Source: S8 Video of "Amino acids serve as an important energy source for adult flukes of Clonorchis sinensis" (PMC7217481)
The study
The authors keep adult liver flukes, collected from the bile ducts of infected rats, in culture solutions with different nutrients. They ask which energy sources the worms can use and what gluconeogenesis (making glucose from non-carbohydrate precursors) contributes.

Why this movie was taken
It is one of eight movies comparing worms with and without MB05032, a compound known as a specific inhibitor of human fructose-1,6-bisphosphatase, a gluconeogenesis enzyme. The four solutions are high, low and no glucose DMEM and 1 × Locke's, an inorganic solution without added nutrients. Here adult flukes are in 1 × Locke's with MB05032 (20 µM), filmed on day 5 of culture at 37°C and 5% CO2. The untreated counterpart is S7 Video. Single panel, stereoscopic dissecting microscope (Leica S8APO); no fluorescent marker or stain is mentioned. The matching still images are given as × 32; no scale bar, clock or frame interval is given for the movie.

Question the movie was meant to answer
What are the body shape and movement of adult flukes kept in this solution with the compound?

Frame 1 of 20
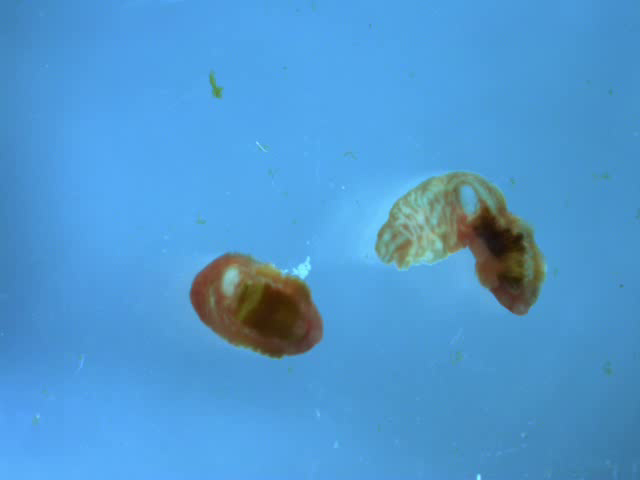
These are two adult *Clonorchis sinensis*, hermaphroditic flatworms that normally lie as thin, extended leaves in the bile ducts. Layers of circular, longitudinal and diagonal muscle under the tegument lengthen, shorten and bend the body, and two suckers anchor it. Adult flukes are known to take up glucose, store glycogen and ferment much of it. In nutrient-free Locke's solution, ATP for muscle and ion pumping must come from internal reserves. MB05032 is meant to block fructose-1,6-bisphosphatase and so stop the worm rebuilding glucose from non-carbohydrate precursors; its action on the fluke enzyme is inferred from the human one. Shape and movement serve as the readout.

On day 5 neither worm is extended. One has drawn into a compact oval; the other is sharply bent near mid-body, its margin puckered. The bent worm's organs remain distinct: a dark uterus, probably packed with eggs, fills the narrower front half, a pale oval that is probably the seminal receptacle lies behind it, and pale branches, probably testes, spread through the hind body. Such shortening could be active contraction, or a fixed posture in a failing worm. One frame cannot separate these, show viability, or assign the shape to starvation or the inhibitor.

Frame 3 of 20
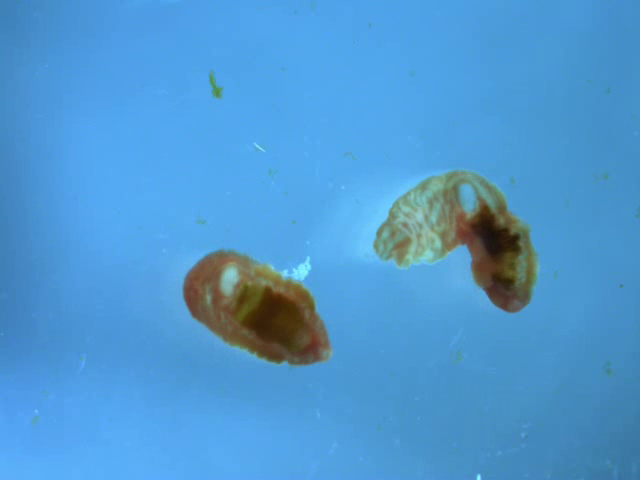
Both worms are alive and still driving their muscles, so their compact shapes are not simply the fixed posture of dead animals, one of the possibilities left open earlier. The oval worm first pushes its blunt front end out into a narrow point with a pale tip, probably the oral sucker, and then its whole body lengthens, by about 16% in all. In the forebody, circular muscle probably squeezes while longitudinal muscle relaxes. The trunk, however, lengthens without narrowing, so it must become thinner from back to belly, perhaps by the dorsoventral muscles that trematodes also have (PMC4571110), or let out tissue that was tucked away.

The bent worm does the reverse: its pointed front shortens and rounds, then partly re-extends as the forebody flexes a few degrees toward the inside of the bend, which fits longitudinal contraction stronger on that side. Its hind body barely changes shape, and the sharp bend persists.

After five days without added nutrients, nerve and muscle therefore still have some usable ATP, probably from remaining reserves. These small movements do not reveal whether gluconeogenesis is blocked, and neither worm changes place.

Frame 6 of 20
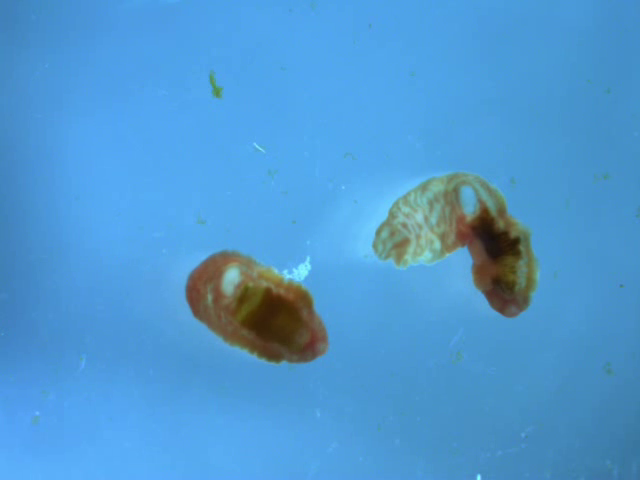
The two worms now swap phases, so each forebody is being driven through both extension and retraction, by opposing muscle layers in turn. The oval worm draws its pale, pointed front back into a blunt end early in the interval and pulls its hind margin slightly forward, so the whole body shortens by about 5%, as expected when longitudinal muscle contracts. The bent worm pushes its rounded front outward again, also mostly early, reversing its earlier shortening; the uterus shifts slightly with the surrounding tissue, probably carried passively. After that both animals hold nearly still, so strokes come in bouts separated by quiet periods.

Reversal in both animals argues against a simple slide into permanent contraction: the muscle can still relax, which takes ATP to pump calcium back out of the contractile machinery. The strokes remain small, however. The bent worm's hind body stays puckered and nearly still, and its bend does not open. Whether low energy, weak nervous drive or the compound limits this range cannot be told without the untreated worms.

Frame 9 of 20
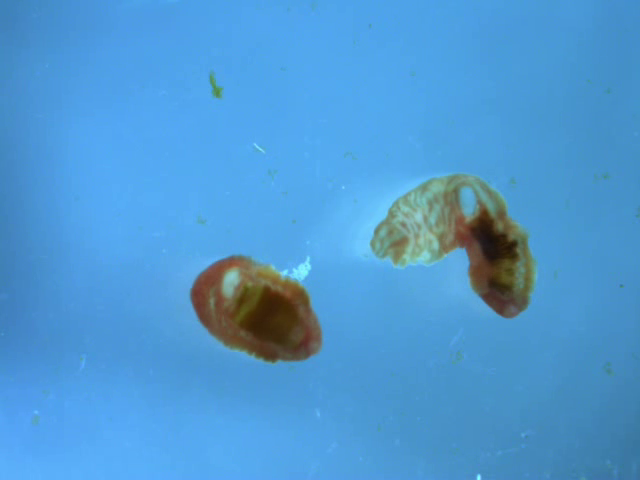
The oval worm continues the shortening stroke it had begun, and the contraction now reaches the whole body: the front end draws in first, then the hind margin is pulled forward, mostly late in the interval, leaving the outline rounder. This front-to-back order would fit longitudinal muscle being recruited backward along the body, probably by nerve cords running from the head ganglia, although one weak stroke cannot establish a wave. With both ends drawn toward the middle, the worm gains no ground.

The bent worm makes a brief stroke of its own: its front pulls back and rounds late in the interval, then pushes out again to about its former reach, with a slightly more tapered outline. Longitudinal muscle thus probably contracts and lets go within a short time, and the uterus is compressed and released with it; no eggs are seen leaving. The hind body keeps its puckered shape but turns by about two degrees as a unit, together with the forebody, so the bend itself hardly changes. These worms can still contract locally, but are not producing the long extension needed to travel.

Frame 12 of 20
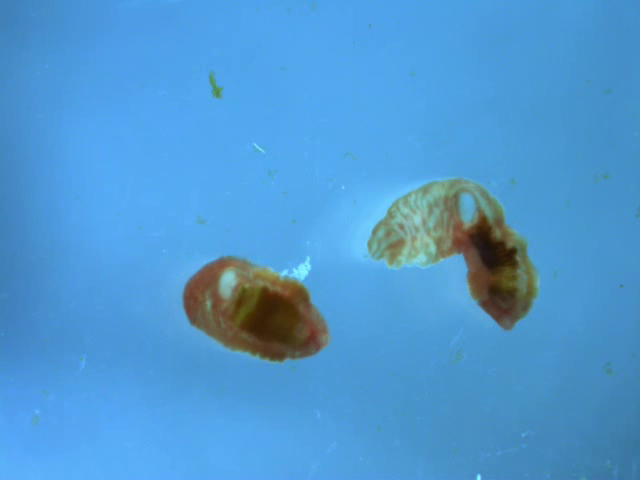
Both worms are now in an extension stroke together, so their earlier opposite phases were not a fixed alternation; each animal probably runs its own motor rhythm. The oval worm reverses its whole-body shortening in two steps with a pause between: the hind margin moves back first, and the front reaches out mainly at the end, swinging a few degrees to one side. The body hardly narrows, so longitudinal relaxation with elastic recoil or thinning of the body fits better than a strong circular squeeze. Because both ends move away from the middle, it again gains no real ground.

The bent worm pushes its rounded front out into a narrow tip, mostly late in the interval, and the bend opens by about five degrees, as if inner-side longitudinal muscle had relaxed. The tissue around the probable seminal receptacle, at the bend, moves forward with this stroke, accounting for about half of the tip's advance. The hind body keeps its puckers and pivots about three degrees. This resembles the probing that flukes make before attaching. No sucker grip is visible, so whether the forebody pulls the mid-body forward or the body simply slides is not known.

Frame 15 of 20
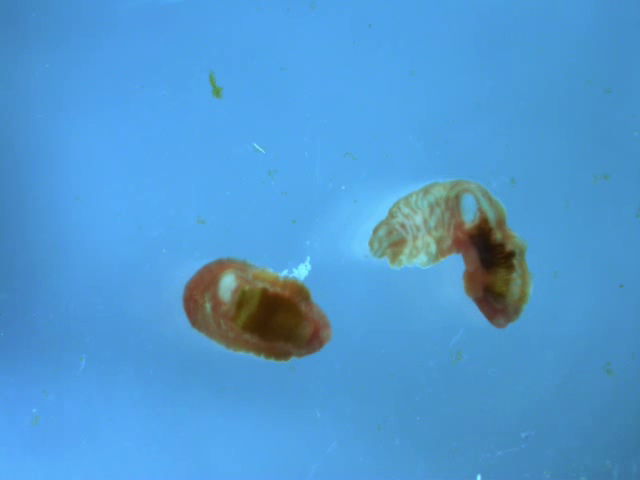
The bent worm ends its probing stroke and pulls back. The narrow front tip softens first, then becomes blunt as the forebody flexes toward the inside of the bend, mostly by mid-interval, and the new posture then holds. The forebody turns about five degrees while the hind body hardly turns, so the bend closes again by about as much as it had opened. This fits circular muscle around the probable oral sucker letting go while longitudinal muscle contracts more strongly on the inner side. The front of the uterus moves with the surrounding tissue. The tissue at the bend does not slide back, so the small advance made during the extension is kept.

The same shorten-and-swing movement appeared near the start, so the forebody is probably repeating a stroke, extending and then retracting toward the same side. That bias may reflect stronger tone in the inner muscle, or simply the existing bend setting the direction of least resistance.

The oval worm lengthens a little more, shortens briefly as its hind margin is drawn in, then relaxes to about its previous length, so even its level phase contains a small stroke. Both worms keep muscle control, but neither releases its compact posture or travels.

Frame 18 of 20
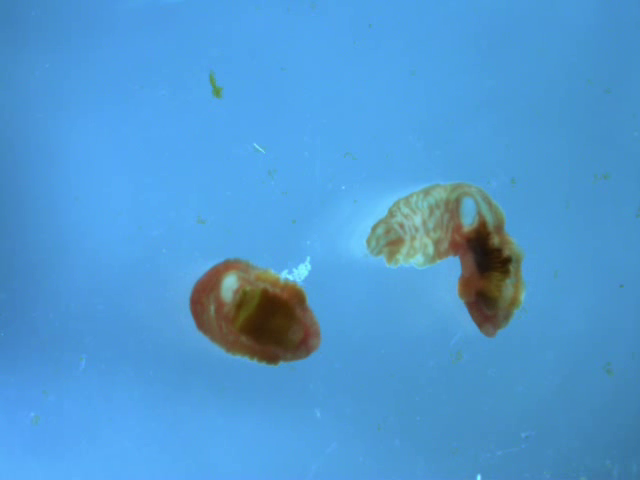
Both worms begin another stroke, again in opposite directions. The oval worm ends its levelled-off extension and shortens: its front makes a small retraction and sideways shift first and partly recovers, then both ends draw inward late in the interval, cutting body length by about a tenth and leaving the body rounder. This again fits longitudinal muscle contracting along the body after a brief, local start at the front.

The bent worm holds its blunt posture at first, then pushes its front into a narrower tip, probably by a circular squeeze, while the tip leans further toward the side of the bend. Most of this swing is not bending: the hind body turns by about three degrees and the uterus region by about four in the same sense, so the whole worm pivots with its bend nearly unchanged, and only the tip adds a little flexion. The hind body keeps its puckered shape, as if it were a passive load turned by the forebody, although a slow slide on the dish cannot be excluded.

Motor control therefore persists, with small repeated strokes, but the bend does not open and neither worm makes real headway.

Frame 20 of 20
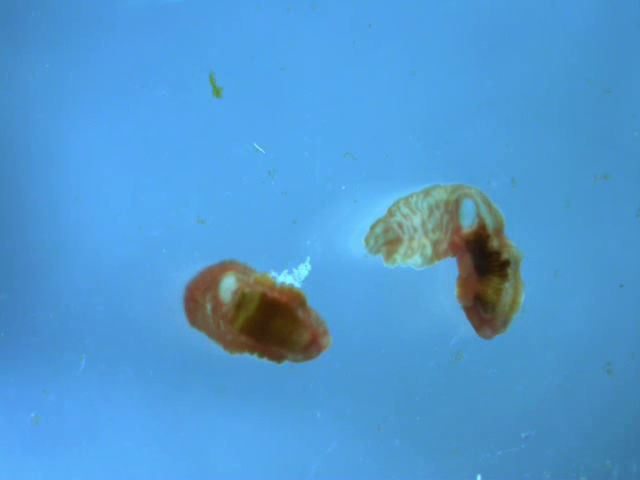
The oval worm reverses its shortening and lengthens again: both ends move outward early in the interval, then the body largely holds that length while the front narrows slightly. Probably longitudinal muscle relaxes along the body and circular muscle then squeezes the forebody. Its probable seminal receptacle, which normally lies behind the uterus with the testes farther back, sits close to the hind margin, so the hind body is probably strongly contracted or tucked underneath.

The bent worm's tip becomes slightly blunter. Forebody and hind body turn together by about one degree, so the bend holds. Since the start the whole worm has pivoted about 13 degrees with its bend almost unchanged, and the tissue at the bend has shifted by less than a tenth of body length.

To the end, both day-5 worms remain compact but alive, repeatedly contracting and relaxing with almost no travel. Nerve and muscle thus retain some energy supply. Whether MB05032 weakens these strokes beyond nutrient lack alone depends on the untreated worms, and motility cannot show that the enzyme was blocked.

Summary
Two adult flukes on day 5 in nutrient-free Locke's solution with MB05032 remain compact but alive. Only frame numbers give the timing. The oval worm extends its front and then its body, by about 16% (frames 1–3), shortens (3–9), lengthens in steps (9–13), shortens briefly (14), re-extends (15–17), shortens by about a tenth (18) and lengthens again (19–20). Its trunk lengthens without narrowing, so besides circular and longitudinal muscle, thinning of the body or release of tucked tissue probably contributes. The bent worm's forebody shortens and flexes inward (1–3), re-extends (3–6), retracts briefly (8), pushes out while its bend opens about five degrees (9–12), flexes back (12–15), then narrows (15–18) and blunts slightly (18–20). Over the movie its puckered hind body and its forebody turn together by about 13 degrees, so most of the final swing is a pivot of the whole worm, with the bend staying near a right angle. Debris on the dish stays in place, so neither strokes nor pivot are image drift. Nerve and muscle must still have ATP, presumably from internal reserves. That is plausible without nutrients: untreated adults from rabbits survived up to 60 days in 1 × Locke's (PMC3527588).

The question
The worms are short and contracted: one is a compact oval, the other stays bent at about a right angle with a puckered hind body (frames 1–20). They move by small, repeated, reversible strokes, mainly of the forebody in the bent worm (frames 1, 6, 8, 12 and 15) and of the whole body in the oval worm (compare 1 with 3, and 18 with 20). Net shift of the body centre is only about 10% of body length in the bent worm and 5% in the oval one, without full extension. The movie answers the descriptive question clearly for these two animals, except for speed, because the frame interval is unknown. In S7, the three untreated worms are mostly flat and long, turn, fold and unfold, change length much more (one by about 45%) and shift by roughly a quarter to two fifths of a body length over the same number of frames. This fits weaker movement with the compound, but few worms and unknown frame intervals limit the comparison, and only biochemical evidence can show that the enzyme was inhibited.

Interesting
1. The bent worm's forebody cycles while its hind body turns almost rigidly. In trematodes the region in front of the ventral sucker is specialised for locomotion and the region behind it is usually only faintly contractile (PMC4571110), so part of this difference may be normal. Yet hind bodies in S7 fold and narrow strongly, so hind muscle here may be locked in tone or short of ATP. The regional difference is clear, but its cause is a guess. Separate stimulation of each region, with regional ATP and glycogen measurements, would test this.

2. In the oval worm the probable seminal receptacle lies near the hind margin, leaving little visible room for testes. An untreated worm in S7 starts with its hind end folded under, close behind the receptacle, and opens it by the next frame. Tucking is therefore possible without the compound and is the likeliest explanation here, but the oval worm never opens. My confidence is moderate. Side views, or relaxing and clearing the worm, would decide.

3. The bent worm's uterus is darkest toward the hind end and paler forward. One untreated worm in high glucose (S1) shows a similar gradient, so starvation or the compound need not be the cause. Cultured worms pass eggs already formed in the host, and in Locke's solution the counts rise from day 1 to day 7 (PMC3527588), so emptying from the front is one possibility; coil packing or thickness is another. My confidence is low. Whole mounts and daily egg counts, with and without nutrients and the compound, would test it.

